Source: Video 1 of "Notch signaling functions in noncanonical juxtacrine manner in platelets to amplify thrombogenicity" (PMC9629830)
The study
The authors ask whether the Notch pathway operates in platelets, which have no nucleus, and whether it has any role in platelet activation and thrombosis. They use human platelets and blood, and a mouse model of arterial thrombosis.

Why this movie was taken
It is the drug-treated half of a pair; a separate movie shows a vehicle control. A 4-5-week-old Swiss albino mouse was given DAPT (50 mg/kg, intraperitoneal), an inhibitor of γ-secretase, the protease that cleaves Notch. Circulating platelets were labelled with DyLight 488 anti-GPIbβ antibody (green). The mesentery was exposed in the anaesthetised animal and an arteriole (100-150 µm in diameter) injured by topical filter paper soaked in 10% ferric chloride for 3 min. Single-panel intravital epifluorescence view. Vessels were followed for up to 40 min or until occlusion; the frame interval and the exact start relative to injury are not stated. No clock or scale bar is visible; many frames are repeats.

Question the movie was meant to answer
In a DAPT-treated mouse, when and where do labelled platelets accumulate in the injured arteriole, if at all, and how does any accumulation change over time?

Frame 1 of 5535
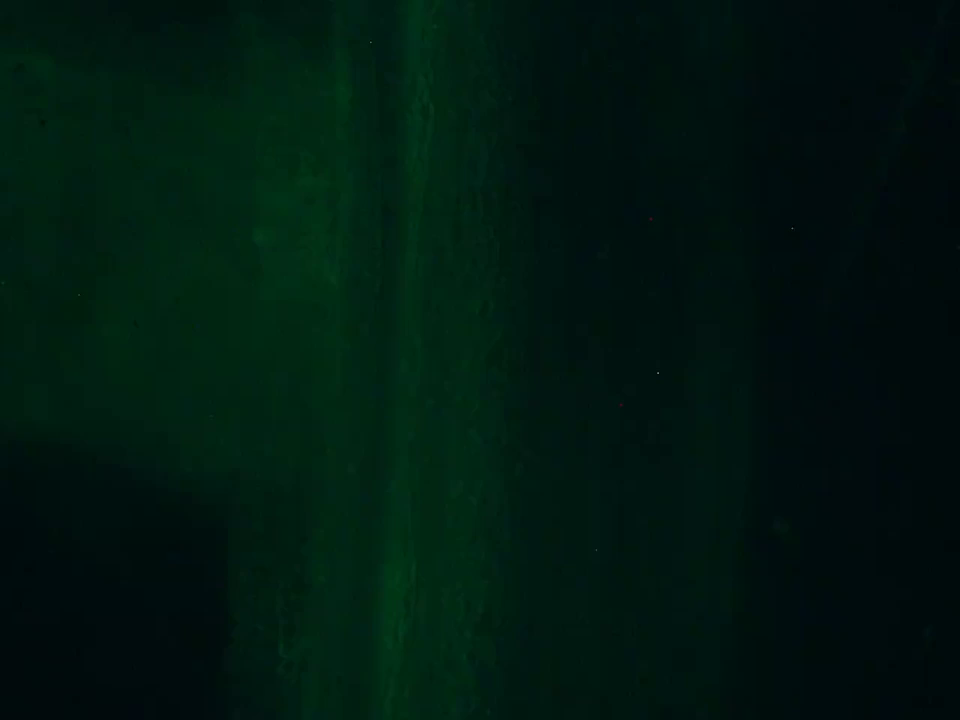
The system is a mesenteric arteriole carrying fast-flowing blood, in which platelets normally slide past an intact endothelium that keeps them quiet with nitric oxide and prostacyclin. Ferric chloride damages that lining by oxidation, probably with help from damaged red cells (PMC4116643). In this model, platelets are then known to attach through GPIb and von Willebrand factor, as well as to exposed matrix. ADP, thromboxane and thrombin activate them, and fibrinogen bridging αIIbβ3 integrins builds a thrombus that may block flow. Anti-GPIbβ labels resting and activated platelets alike, so local brightness reports how many have gathered, not their activation state. The experiment asks whether γ-secretase, which DAPT inhibits, contributes to this build-up. Platelets lack a nucleus, so any Notch role in them would have to be non-transcriptional; DAPT given to the whole animal also reaches endothelium and leukocytes, and γ-secretase has other substrates.

At present the arteriole shows no convincing thrombus. The elongated band, probably the vessel, carries only weak, diffuse signal with faint lengthwise streaks, and no compact, bright aggregate stands out on its wall. The pale, clean-edged patch lying against it is probably the ferric chloride-soaked filter paper, glowing by itself, so the injury is likely under way rather than still to come. Platelets too fast or sparse to resolve would look similar, so one frame cannot establish flow or exclude small adherent clusters.

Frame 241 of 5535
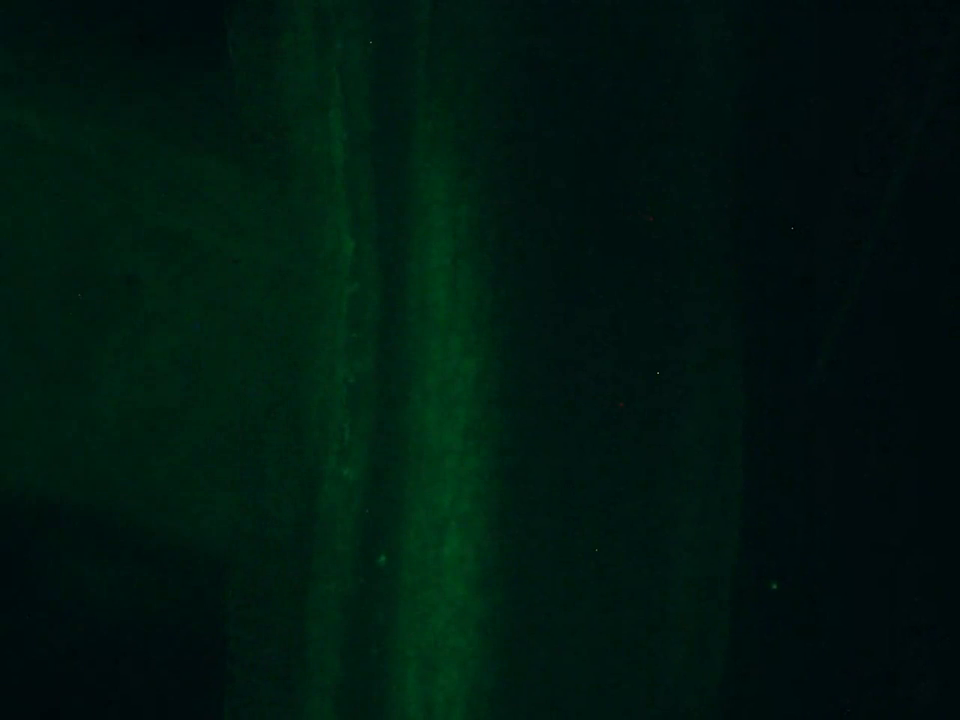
The vessel region still shows no convincing platelet thrombus while the filter paper stays against it. Signal first strengthens along the band beside the paper, then fades there as the neighbouring band brightens, from its lower stretch upward. This could reflect labelled platelets lining or filling different parts of the vasculature, or the wall itself changing as ferric chloride soaks in. However, the vessel also shifts at the start and edges sharpen, so refocusing could produce the same exchange, and I would not call it platelet recruitment followed by loss. A true thrombus should become a compact mass that stays put and grows, whereas the brighter band is broad and diffuse.

A few small points now persist along the first band, and one speck sits in the dark lane in the last part of the interval; these may be adherent platelets or tiny clusters, but none clearly enlarges. The earlier "single band" reading needs correcting: there are two bands separated by a dark lane, perhaps paired vessels or two sides of one vessel. A faint outer contour also runs along each side, beyond both bands, so the lumen is not yet certain. Nothing here isolates a DAPT effect.

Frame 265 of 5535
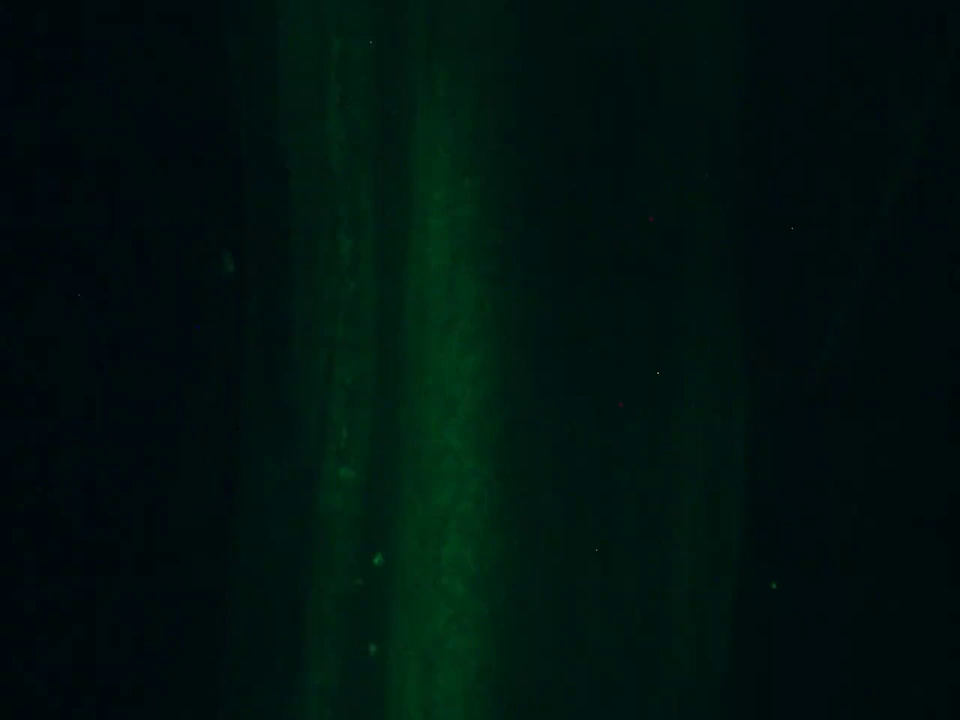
The DAPT-treated vessel still builds no thrombus as the injury period apparently ends, but a few small GPIbβ-positive points appear to be held in place, as expected of adherent platelets or small clusters rather than cells carried by flow. The point low on the narrower band and the speck in the dark lane keep nearly the same positions without clearly enlarging. A second speck is now clear farther along the lane, and a faint one sits just outside the vessel's outer contour. The lane speck was fainter and closer to its neighbour partway through, so it may have slid or been replaced by another. It could be a platelet gripping weakly through GPIb, or a leukocyte carrying platelets.

The whole field goes nearly dark and then recovers, and the pale patch is gone afterward while both bands stay put. This is probably the filter paper being lifted off, so ferric chloride exposure stops here and later changes can be counted from this point, though a cut in the recording is possible. The narrower band dims at the same moment, mostly through losing the paper's stray light and not through loss of platelets. The broad band remains diffuse, consistent with labelled blood but not proof of flow.

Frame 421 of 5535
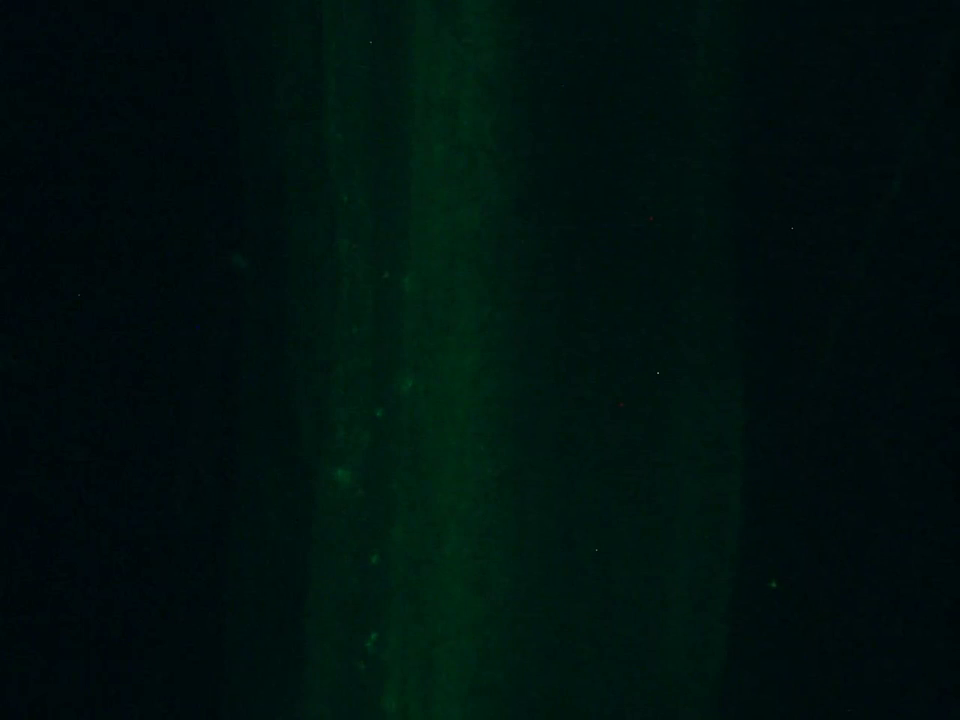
Platelets are now probably being captured at several separate sites, but the clusters stay small and do not consolidate into a thrombus. The GPIbβ-positive point low on the narrower band brightens and swells abruptly, then shrinks and fades while staying in place. The lower lane speck later brightens and elongates, then resolves into two smaller points. Gain followed by partial loss in one spot fits platelets joining and then detaching under shear, before fibrinogen bridges and fibrin stabilise the mass. Rolling or refocusing could look similar.

New specks appear late along the lane and the near margin of the broad band. Two of these sites on the margin persist across successive views while another disappears, suggesting both firm and brief adhesion. Their alignment makes a vessel wall there plausible.

The broad band dims throughout, so bleaching or focus may account for some of the fading, though not the earlier brightening. Without the control, weak cluster growth cannot be credited to DAPT.

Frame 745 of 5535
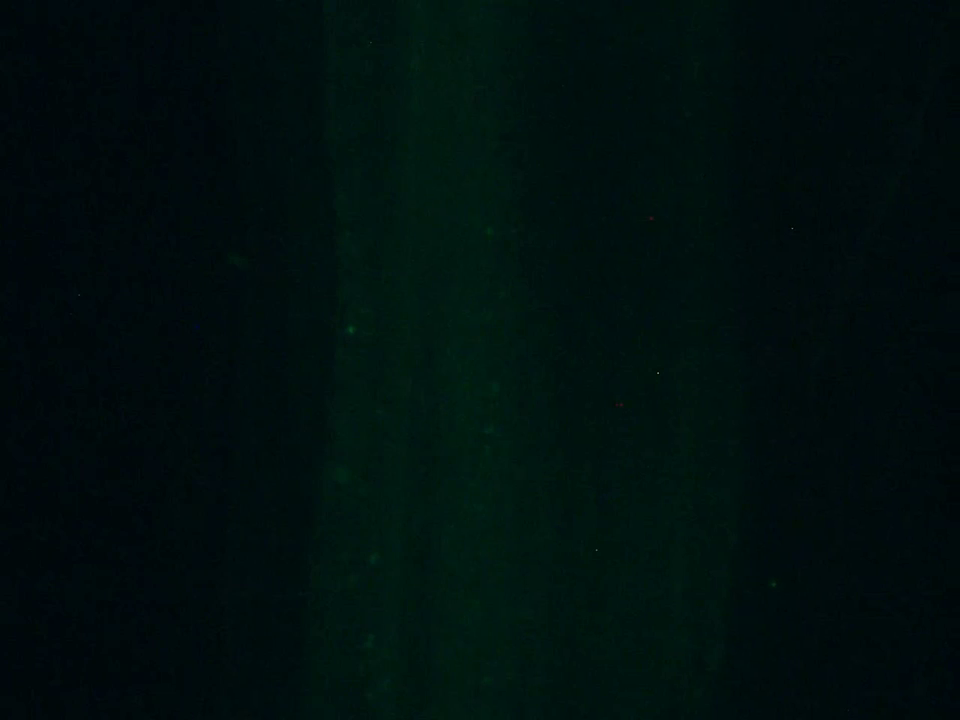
Platelet adhesion turns over rather than building a thrombus: some small clusters hold, others are lost, and a new one probably forms. The two lower lane sites keep their GPIbβ signal in place but dimmer, and the point low on the narrower band, recently the largest, is reduced to a faint smudge. The sites on the near margin of the broad band, with the lane speck beside them, are no longer seen. A compact new point sits at the narrower band's outer edge, and faint ones lie toward the broad band's far side.

This pattern fits attachment through GPIb without enough αIIbβ3 bridging or fibrin to resist shear, though the cause is a guess. In other ferric chloride injuries, the first small thrombi are likewise washed away before stable ones form (PMC4116643). Both bands lose diffuse signal while the tissue outside does not, so illumination is steady; bleaching of the label, fewer labelled platelets in the blood or defocus could explain that part of the fading, but not the new point.

The dark lane is now less distinct, making two sides of one vessel somewhat more plausible than paired vessels. No occlusion is visible, and flow cannot be judged.

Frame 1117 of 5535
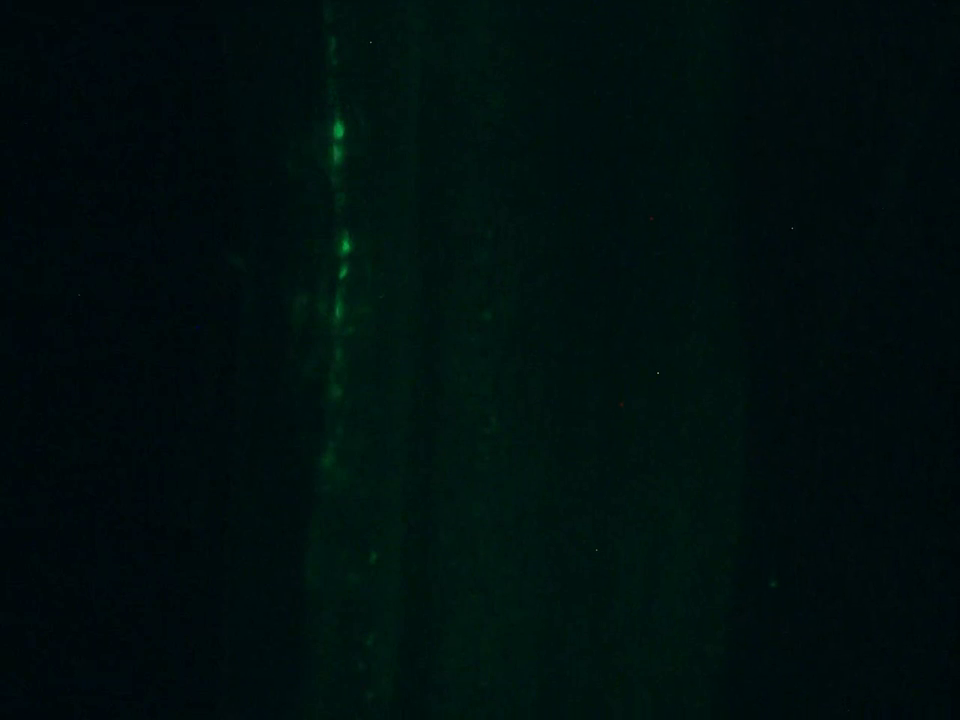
The DAPT-treated arteriole is now accumulating platelets along one wall, so γ-secretase inhibition has not abolished adhesion or early thrombus growth here. GPIbβ-positive points first line the outer edge of the narrower band as faint beads, then several separate sites brighten and enlarge in place. By the end they nearly join into a chain, growing fastest in the latter part of the interval. Blood signal elsewhere dims slightly, so neither brighter illumination nor general refocusing explains the gain.

Multiple starting points suggest patchy endothelial injury, with growth probably sustained by ADP, thromboxane and thrombin as αIIbβ3 bridges recruit more platelets. The older point just inside the edge barely grows, so adhesion alone does not guarantee build-up. Hazy signal outside the chain may be scattered light, out-of-focus platelets on the curved wall, or leakage.

My earlier turnover reading no longer holds for this wall. The opposite margin remains largely bare, and occlusion is not evident. Whether DAPT delayed this onset needs the vehicle control.

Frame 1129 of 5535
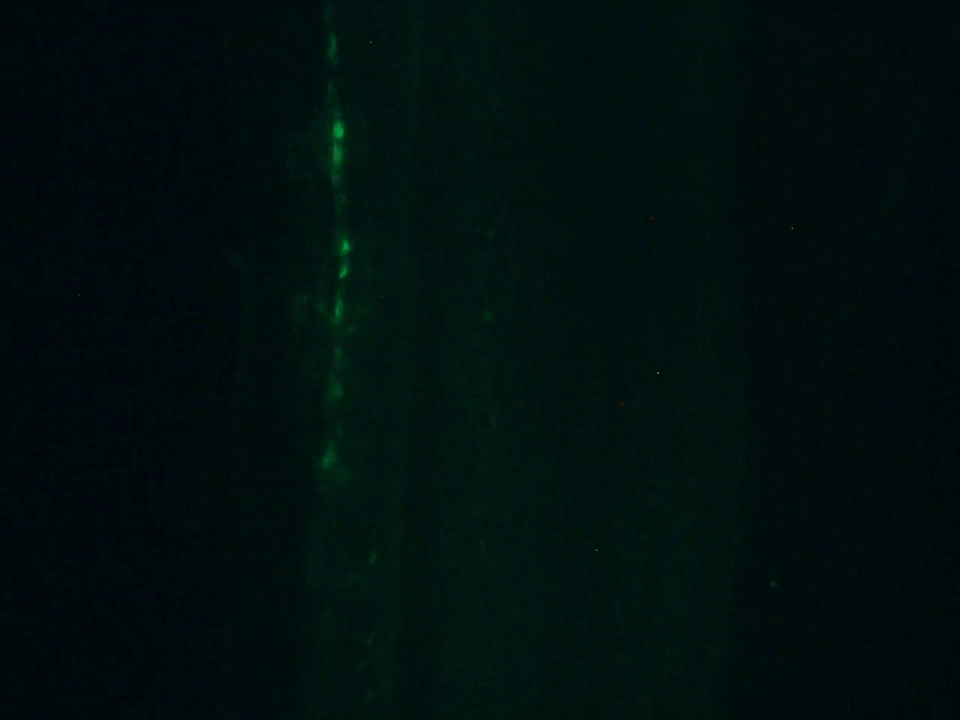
The platelet chain on the injured wall keeps growing, now mostly at its weaker sites rather than at its brightest ones. GPIbβ signal rises at the lowest cluster, which becomes a compact mass, and at the faint beads near the top. The second of the upper pair lengthens along the wall, closing part of the gap below it. Meanwhile the bright middle cluster is slightly smaller and dimmer. Because these neighbours change in opposite directions, a general lighting change does not explain the pattern, though a slight focus shift along the wall could contribute.

This fits platelets joining separate injured patches at different times, while an established cluster loses loosely held cells or packs more tightly. Lengthwise spread may reflect capture in the sheltered flow beside a cluster, but flow direction is not visible. The chain remains thin, with no growth across the lumen and no occlusion. The interval is short, so these gains may not last.

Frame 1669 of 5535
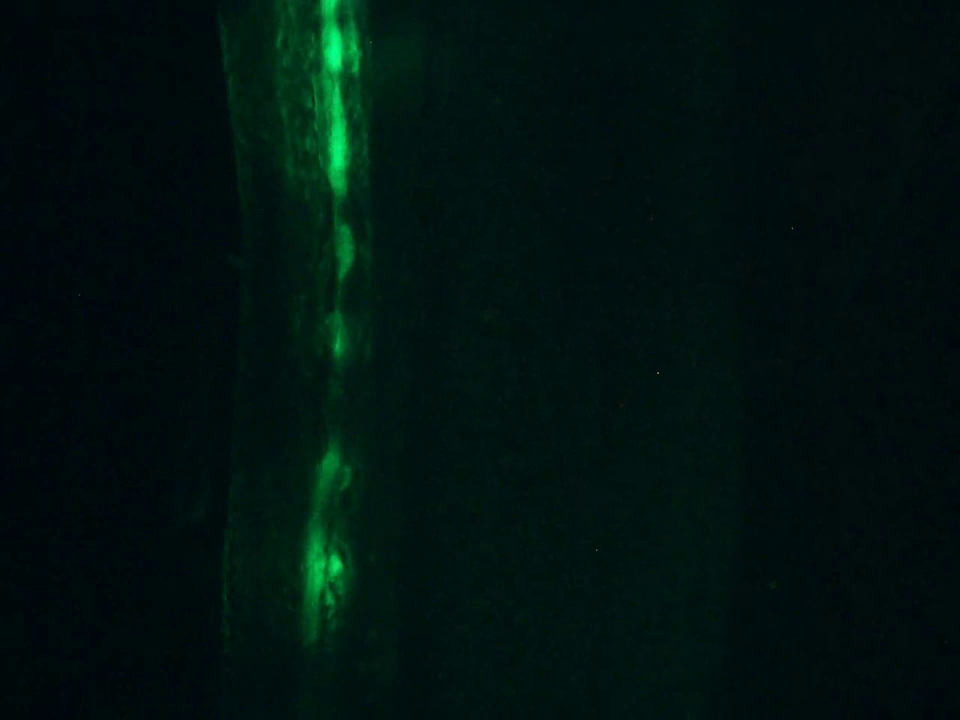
The small clusters have become sizeable thrombi in the DAPT-treated vessel, so γ-secretase inhibition has not prevented sustained growth here. Platelets first gather below the lowest cluster as faint haze, then form a bright, elongated mass that joins it. This mass keeps brightening until about frame 1500, roughly doubling in its last stretch, then loses about a fifth of its signal and shows dark gaps, perhaps through compaction, loss of loosely held cells or sharper focus. The upper clusters keep growing and nearly fuse into a rod, and the one below them about doubles, while the beads between fade except for one that brightens late.

Such acceleration fits ADP, thromboxane and thrombin activating arriving platelets, with αIIbβ3 bridges holding the mass together; the bare stretches suggest patchy injury or detachment.

GPIbβ-positive streaks now flank the upper rod, and a faint contour appears farther out, so my placing of the chain on the outermost wall is doubtful. It may lie within a narrower arteriole, with the thrombus-free broad band its companion venule. Occlusion therefore cannot be judged, and scattered light may add to the halo.

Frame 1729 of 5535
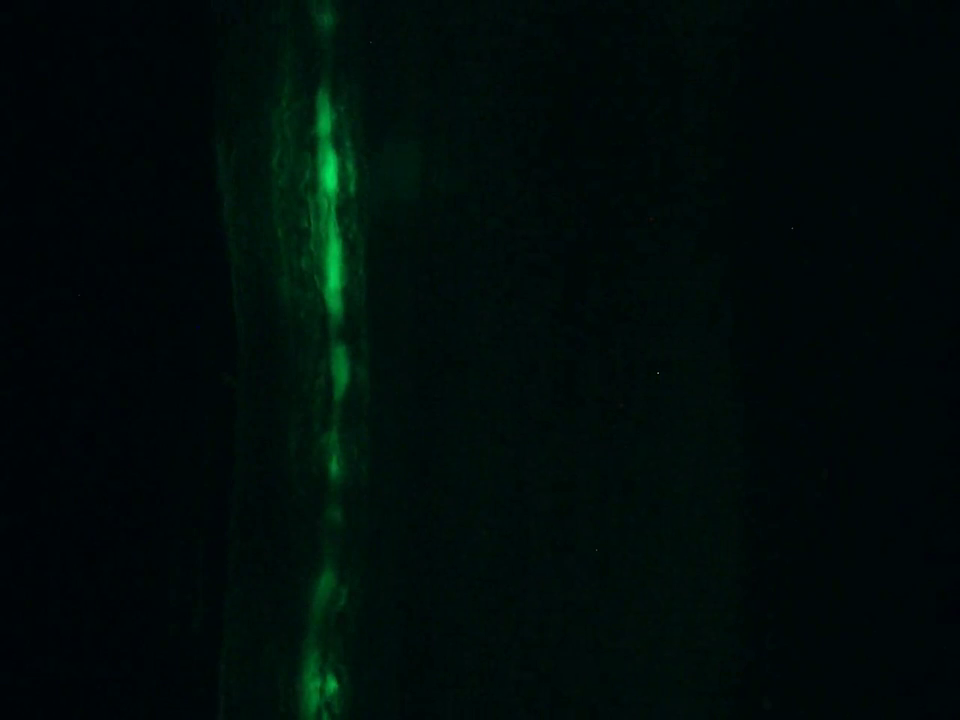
The thrombi stay anchored and gain no clear mass; the whole vessel segment shifts lengthwise, carrying them with it. The upper rod, the beads and the lower mass keep their spacing and shapes, and the flanking GPIbβ-positive streaks and faint outer contours shift with them, so this is not embolisation, in which platelet masses would slide along a stationary wall. The segment lurches, partly returns, then drifts again, probably through gut movement, breathing or repositioning.

The shift brings a further stretch of vessel into view: the rod tapers there, and beyond a weaker stretch lies another platelet cluster. Its appearance is exposure, not new recruitment, but it shows that adhesion extends past the earlier view. Holding together through this movement fits firm αIIbβ3–fibrinogen bridging, perhaps with fibrin, though neither is labelled. Just before the movement the whole picture dims in one step, tissue outside the vessel included, so the thrombi's lower signal reflects a changed camera or lamp setting and not platelet loss, and brightness cannot be compared across this point. The part of the lower mass now out of view cannot be judged, and occlusion remains unresolved.

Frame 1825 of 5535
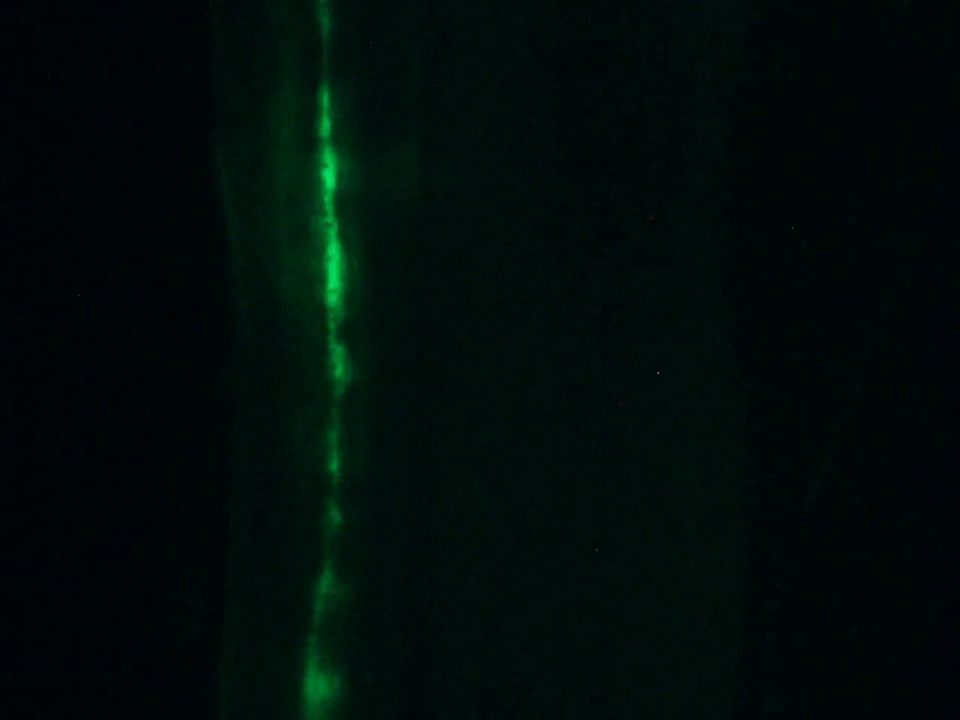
The platelet thrombi hold their places without clear net growth. What changes is the depth being viewed: the whole chain blurs abruptly, then sharpens into a narrower, ragged strand that barely alters afterward. The higher peak GPIbβ signal is therefore not evidence of recruitment.

At this depth, thin platelet-rich threads link most of the clusters, while small dark pits break up the upper rod. The pits could be looser packing, trapped red cells or fibrin, none of which is labelled. The wavy flanking streaks and outer contours dissolve into haze, so they lie at another depth, probably on or around the curved vessel wall; they may be thin platelet deposits or autofluorescent matrix fibres.

The earlier "bare stretches" and the dark gaps in the lower mass were at least partly out-of-focus effects, which weakens my case for strictly patchy injury and detachment. Adhesion under DAPT looks more continuous than it did, but occlusion still cannot be judged.

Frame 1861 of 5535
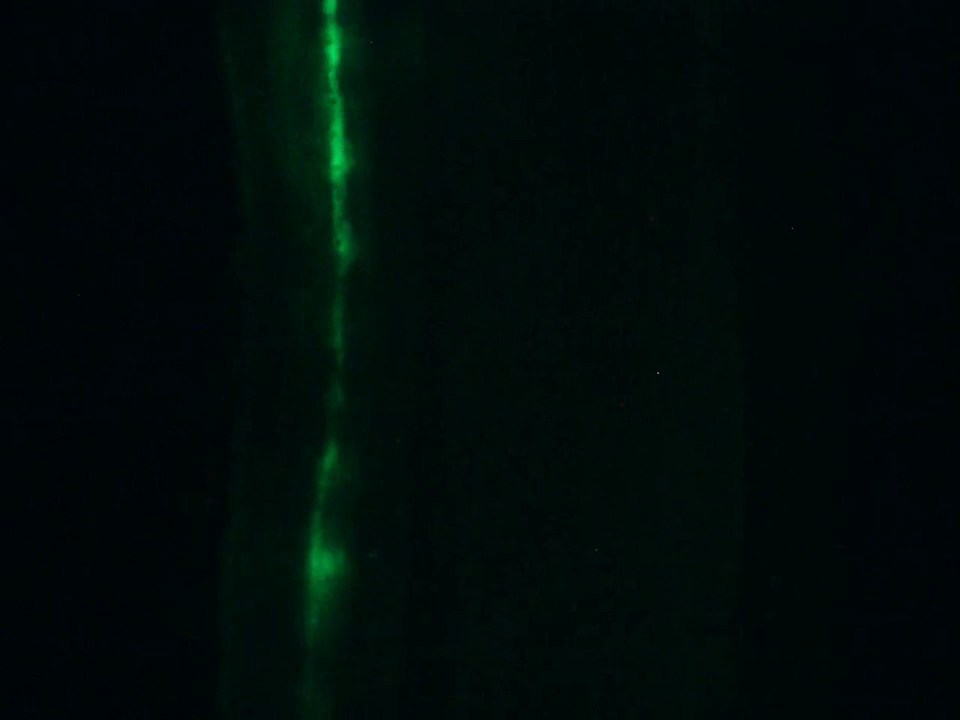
The platelet thrombi stay firmly anchored with no clear growth or loss; the vessel segment again moves lengthwise, this time back the other way, carrying the whole chain with it. The clusters blur into one smooth rod, then reappear with the same gaps and bulges before the shift, which confirms that the apparent fusion depends on focus. Surviving a second displacement intact fits αIIbβ3–fibrinogen bridging, probably with fibrin.

The movement brings the lower mass back into view, so the part that could not be judged earlier has not broken away entirely. It has a bright core with a tapering GPIbβ-positive tail, then only faint haze, suggesting that dense adhesion ends near there or drops out of focus. The dimmer beads above it are probably a focus effect.

Several clusters bulge toward the broad band while their other side stays smoother. Since thrombi grow into the lumen, this weakens my idea that the broad band is a separate venule, but does not settle it. Occlusion is still not evident.

